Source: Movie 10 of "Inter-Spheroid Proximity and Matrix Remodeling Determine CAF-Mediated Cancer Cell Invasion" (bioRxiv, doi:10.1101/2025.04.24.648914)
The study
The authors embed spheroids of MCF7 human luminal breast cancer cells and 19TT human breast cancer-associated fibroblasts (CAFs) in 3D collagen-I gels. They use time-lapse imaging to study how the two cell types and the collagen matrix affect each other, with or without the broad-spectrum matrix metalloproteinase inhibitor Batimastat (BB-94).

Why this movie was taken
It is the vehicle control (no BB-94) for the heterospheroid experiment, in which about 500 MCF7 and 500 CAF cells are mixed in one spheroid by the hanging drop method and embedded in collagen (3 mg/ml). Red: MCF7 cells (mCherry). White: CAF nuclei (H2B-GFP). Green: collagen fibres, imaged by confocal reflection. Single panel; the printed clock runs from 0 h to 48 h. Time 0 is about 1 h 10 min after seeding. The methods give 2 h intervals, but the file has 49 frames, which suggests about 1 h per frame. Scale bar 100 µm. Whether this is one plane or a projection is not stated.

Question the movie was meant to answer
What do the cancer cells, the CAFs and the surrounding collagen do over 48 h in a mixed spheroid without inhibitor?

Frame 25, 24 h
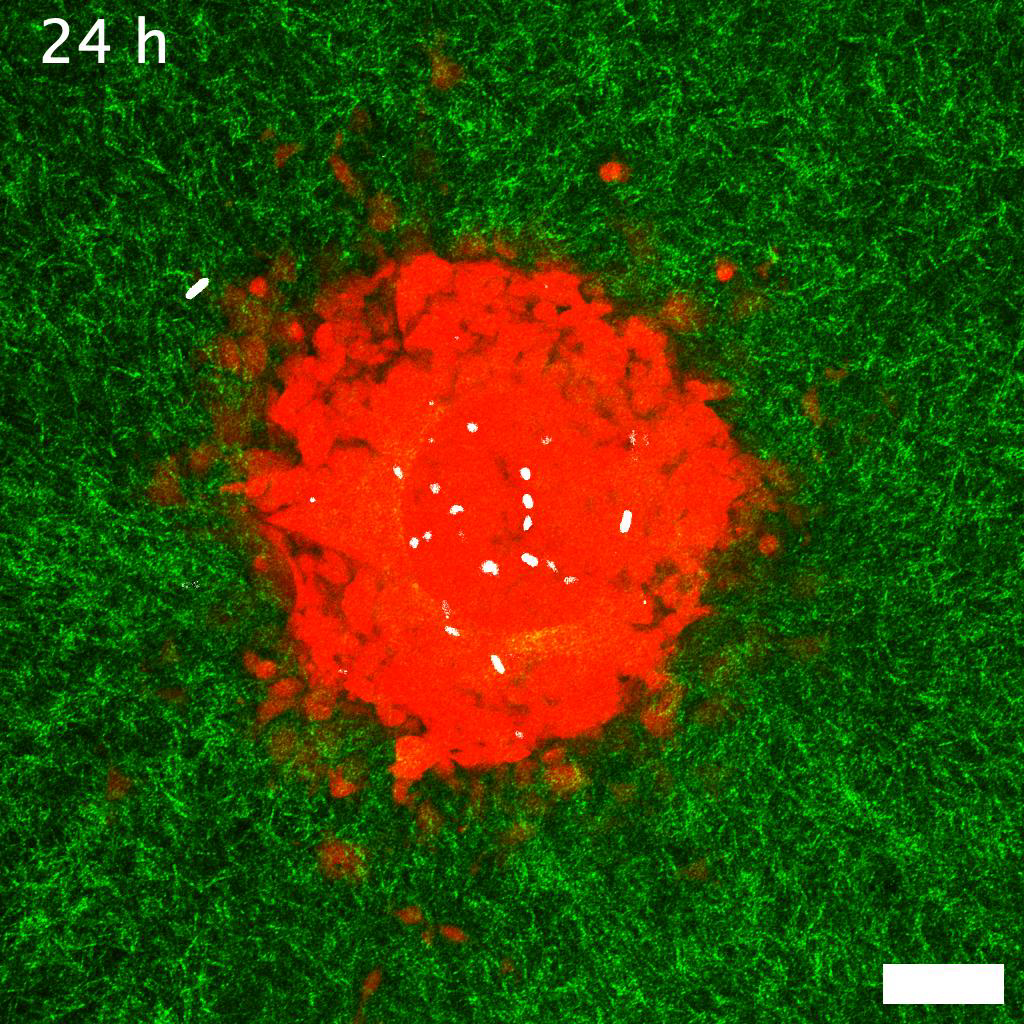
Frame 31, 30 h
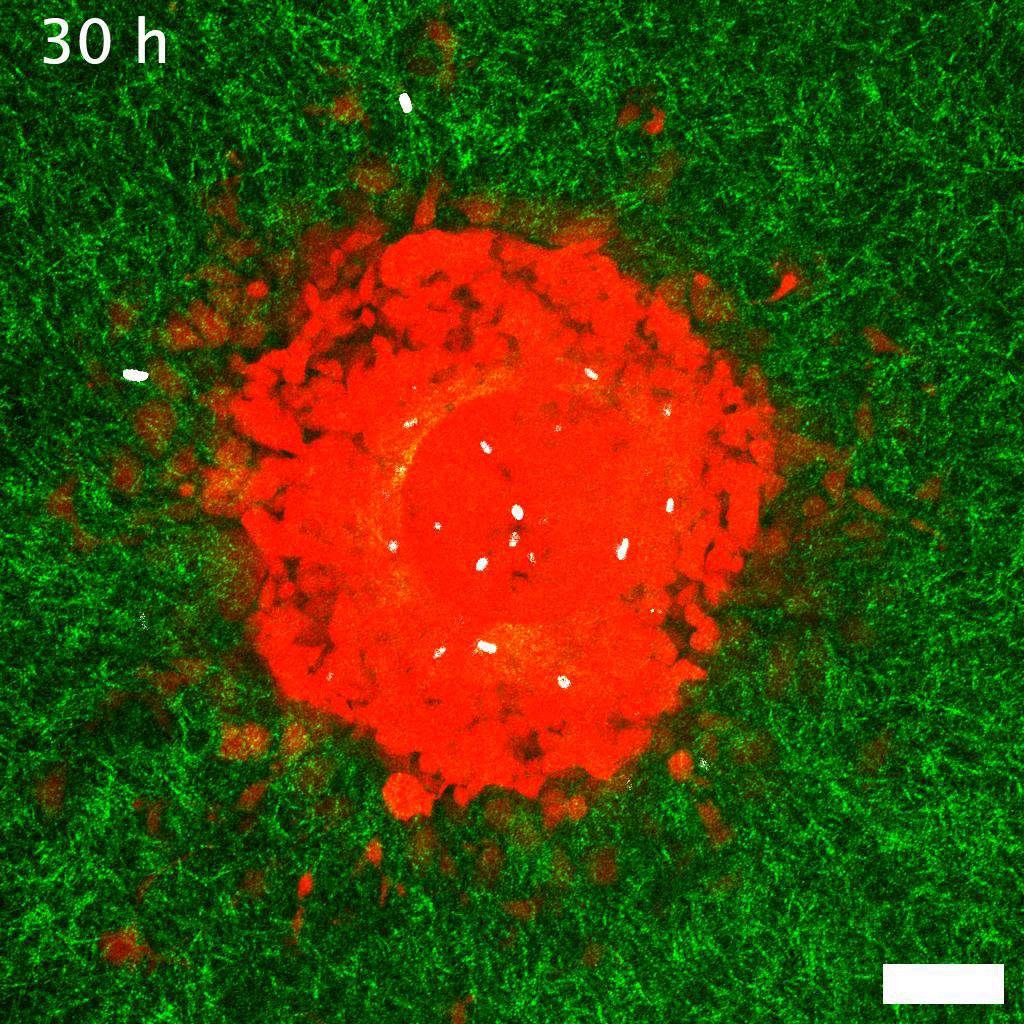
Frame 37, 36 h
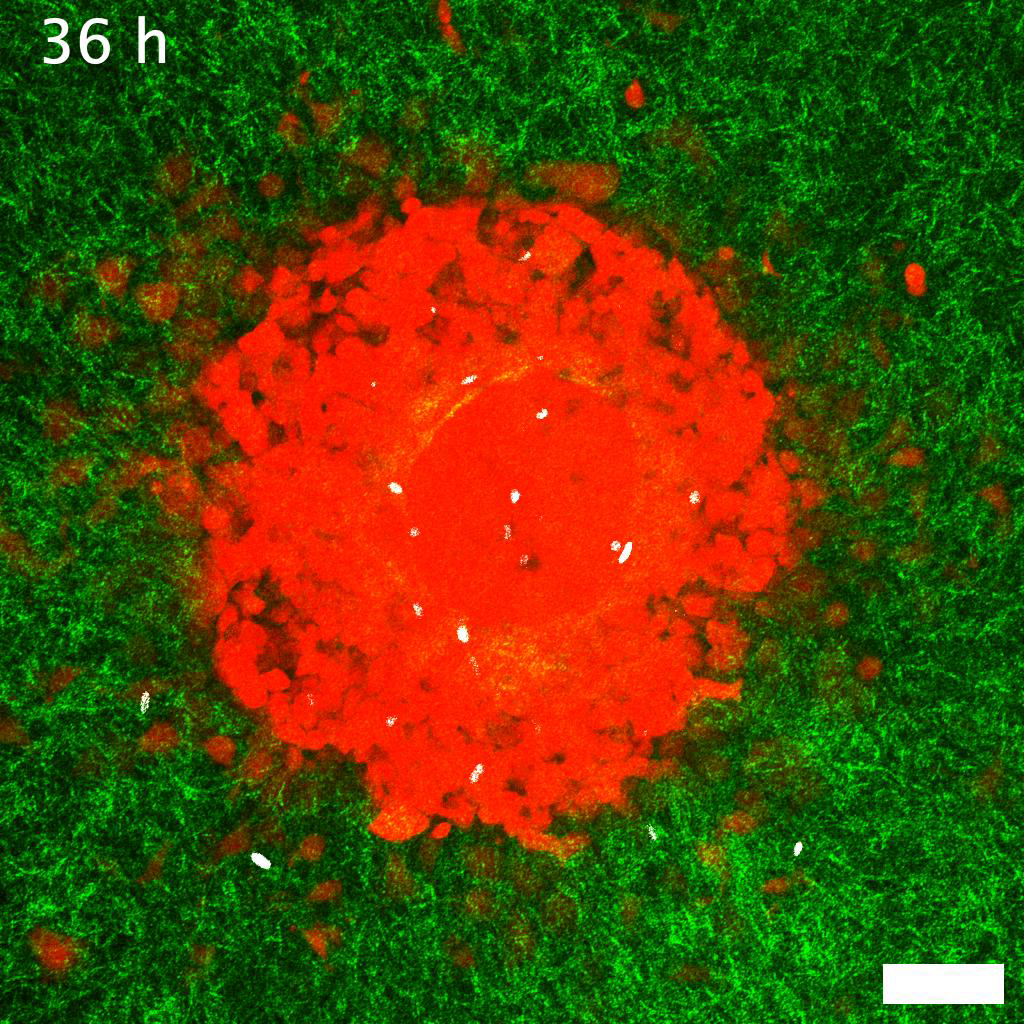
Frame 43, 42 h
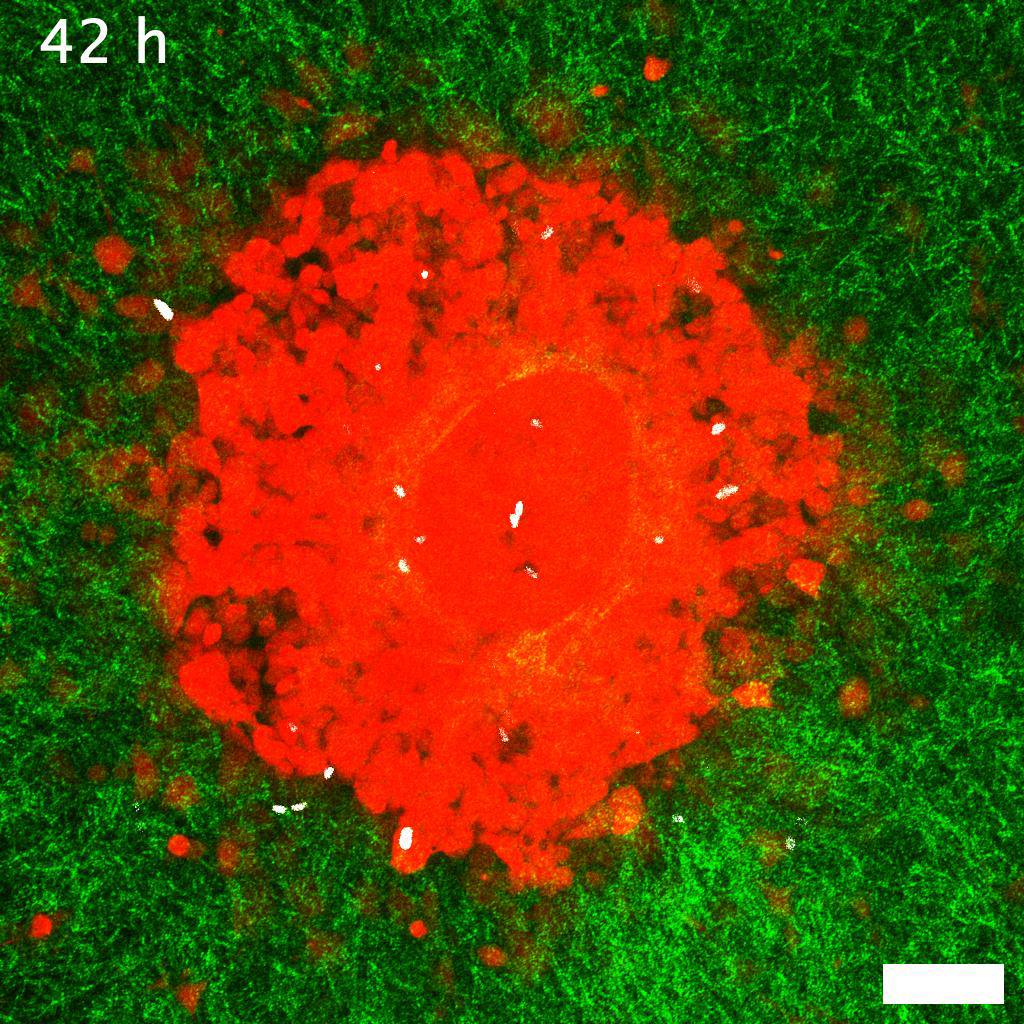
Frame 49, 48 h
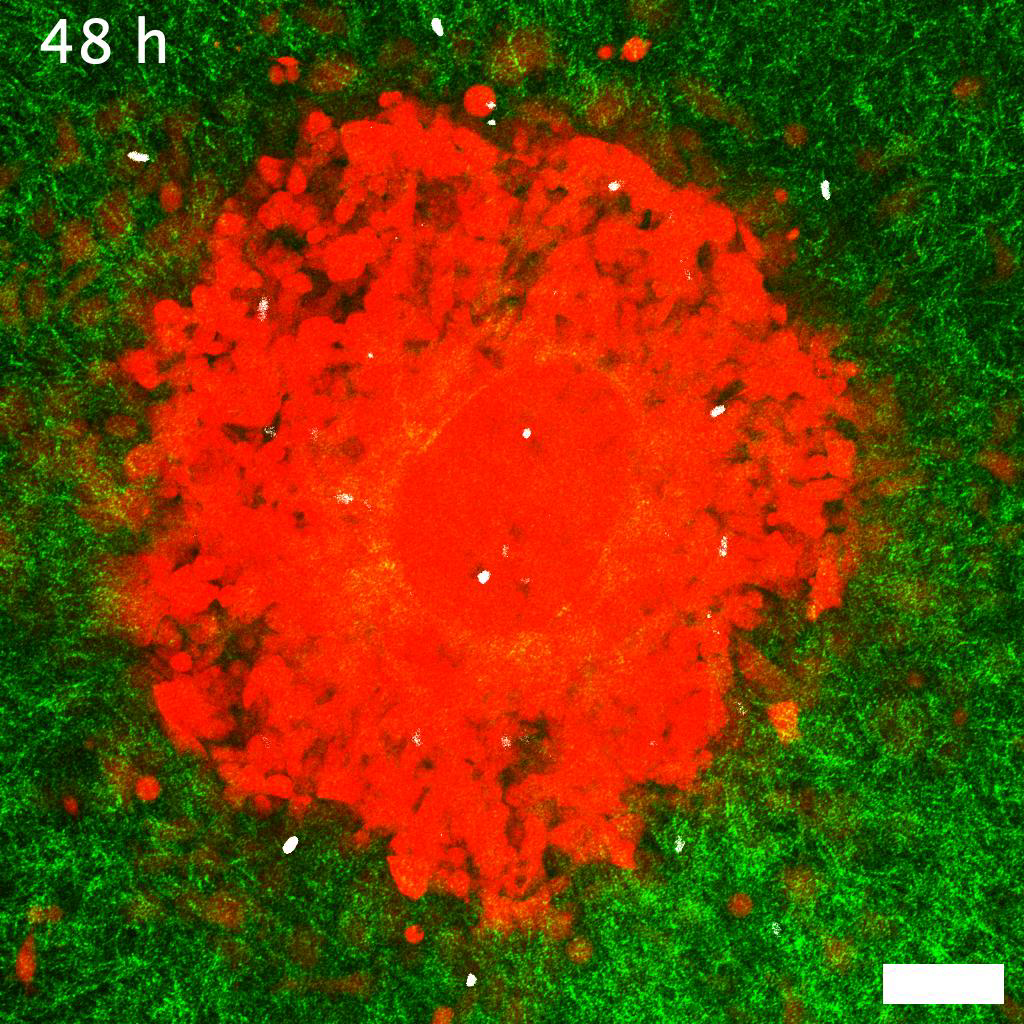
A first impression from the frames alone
CAF nuclei line the inner disc boundary where the collagen-like ring brightens. Seen: at 37-39 h about five of the roughly eight clear CAF nuclei in the close-up sit on or next to the disc perimeter, with few inside it. Fibre-like reflection forms an arc along the same perimeter, clear from about 27 h and stronger by 36-39 h. Inference: CAFs may be leaving the MCF7 core and stopping at collagen trapped between the spheroid and the spreading sheet, perhaps compacting it or adding matrix. The ring could be an internal stop on the way out. A purely geometric alternative is that both become visible where the spheroid curves through the focal plane.

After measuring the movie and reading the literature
Collagen rim is real; fibroblast lining is weak
In one mixed spheroid a collagen-like rim brightens around the inner body while about five fibroblast nuclei pass or pause near it for some hours, but a stable lining is not shown and nothing shows that these fibroblasts make the rim.

What speaks against the finding comes first. The lining rests on about five nuclei in one spheroid. In a band from 12 um inside to 24 um outside the disc edge, 0 of 10 tested frames beat chance when the null is the disc and its near surroundings; 4 of 10 do against the whole sheet, with a window picked after looking. The excess is absent at 45 and 48 h. In the only other heterospheroid, under BB-94, the disc has 0-1 nuclei in that band in the usable frames and no separate rim.

What is seen. The fibroblasts begin as a core inside the cancer cells, as the paper says and as MCF-7 with other fibroblasts does (PMC11246882). As the red cells spread, a dark disc stays in the collagen channel at almost constant area while the sheet doubles. Its rim is real: the excess over the flat core rises about 2.7-fold from 19 h to 38-40 h, with the core and upper-right field unchanged. It is patchy, fibrous and present by 12-15 h. In-plane nuclei inside the disc fall from 15 to 2. Two tracks pause near the edge for 13-14 h; others cross in 1-3 h. Leaving the core is thus supported; stopping at the rim as a rule is not.

What is untested is cause. Nuclei do not sit at the brightest rim sectors (0 of 8 frames), but with 3-6 nuclei this is weak. A rim exists with few or no CAF nuclei at it around one BB-94 MCF7 spheroid (Movie 9) and, weakly, in one CAF-free spheroid (Movie 1; 5-10 levels above its flanks). At the start of Movie 10 collagen signal is already highest at the rim of the red mass. I therefore favour, at 55%, collagen of the original boundary, compacted or reoriented and left behind by the sheet.

Several measurements oppose this. In Movie 9 the side facing the CAFs is as bright or brighter until frame 11. MCF7-only panels in Figs 3 and S4 show no obvious rim, and field intensity stays flat for 24 h. The rim and CAF exit coincide in Movie 10 and are both weak in Movie 11. CAF contraction, which the authors show can brighten fibres, remains a real rival.

Collagen densification at a spheroid edge without fibroblasts is published (PMC6868165). What is left is one example in which such a rim persists inside a spreading sheet. The source figures show it uncommented. More vehicle heterospheroids and the raw stacks would decide.

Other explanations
(1) CAF action on the rim, local or remote (stop, compact, bundle): about 25%. For: transient excess at frames 36-39 by the loose null and 2 long dwellers; rim and CAF exit coincide in Movie 10 and both are weak in Movie 11 (n=1 each); CAFs bundle collagen in Movies 3 and 8 and Fig S3; MCF7-only fields do not brighten. Against: no angular match (weak power), Movie 9 rim with few or no CAF nuclei at it, excess fails the tighter null and is absent by 45-48 h.
(2) Focal-plane geometry alone: about 15%. For: disc area constant for 22 h and under half the t0 red area of 65,800 um2; 20 um z steps, 10x/0.3 lens. Against: 2.7-fold brightening at constant disc size and radial strands. It surely contributes.
(3) New matrix from CAFs or MCF7: about 5%; untested, reflection cannot tell.
(4) Reflection at the cell-gel interface: could explain the thin rims of Movies 1 and 9 and so weakens them as controls; does not explain broad fibrous patches here. A contributor, not scored alone.

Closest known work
Nearest: PMC6868165 (opened): MCF-10A spheroids growing in collagen form a dense collagen layer at the edge in 48 h, a peak in radial SHG, ascribed to compression, without fibroblasts. Same: edge-localised peak. Differs: non-tumour line, SHG, no CAFs, no sheet beyond the rim. Left as new: only that the rim stays visible inside the spreading MCF7 sheet while core CAFs leave, in one spheroid.
PMC10618488 (opened): CAFs form a contractile capsule round cancer clusters. Differs: dense continuous ring from outside, not about five nuclei leaving from inside.
PMC10869726 (opened): confinement makes fibroblasts wrap cancer spheroids. Differs: alginate capsule, days, HT29/NIH3T3.
PMC11246882 (opened): MCF-7 surrounds a fibroblast core; same starting arrangement.
PMC10875056 (opened): MCF7 spheroids in collagen and agarose; expansion forces measured in agarose; no ring in the passages read.

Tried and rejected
Edge tracing backward from frame 49 slipped at the top after frame 42; retraced forward from 40 and checked on overlays. Two scripts failed on a filter argument and an empty bin. Red is saturated, so not used for the disc. Two band windows and two nulls were tried for nuclei; only the post-hoc window with the loose null gave P<0.05. My earlier wording that the Movie 9 rim is brightest away from the CAFs is withdrawn except for frames 13-15, and its max-based ratio is biased upward, so the mean profile is used. Movie 8 has CAFs around its disc and is not evidence for a CAF-free rim. In Movie 11 the automatic edge is unreliable at frames 25, 43 and 49 (too small or jagged on the overlay), so its 8 and 5 band nuclei at 25 and 49 are not used; frames 31 and 37, whose overlays look good, give 0 and 1, and 40 and 46 (overlay not shown) 1 and 1. Movie 3 judged by eye only.

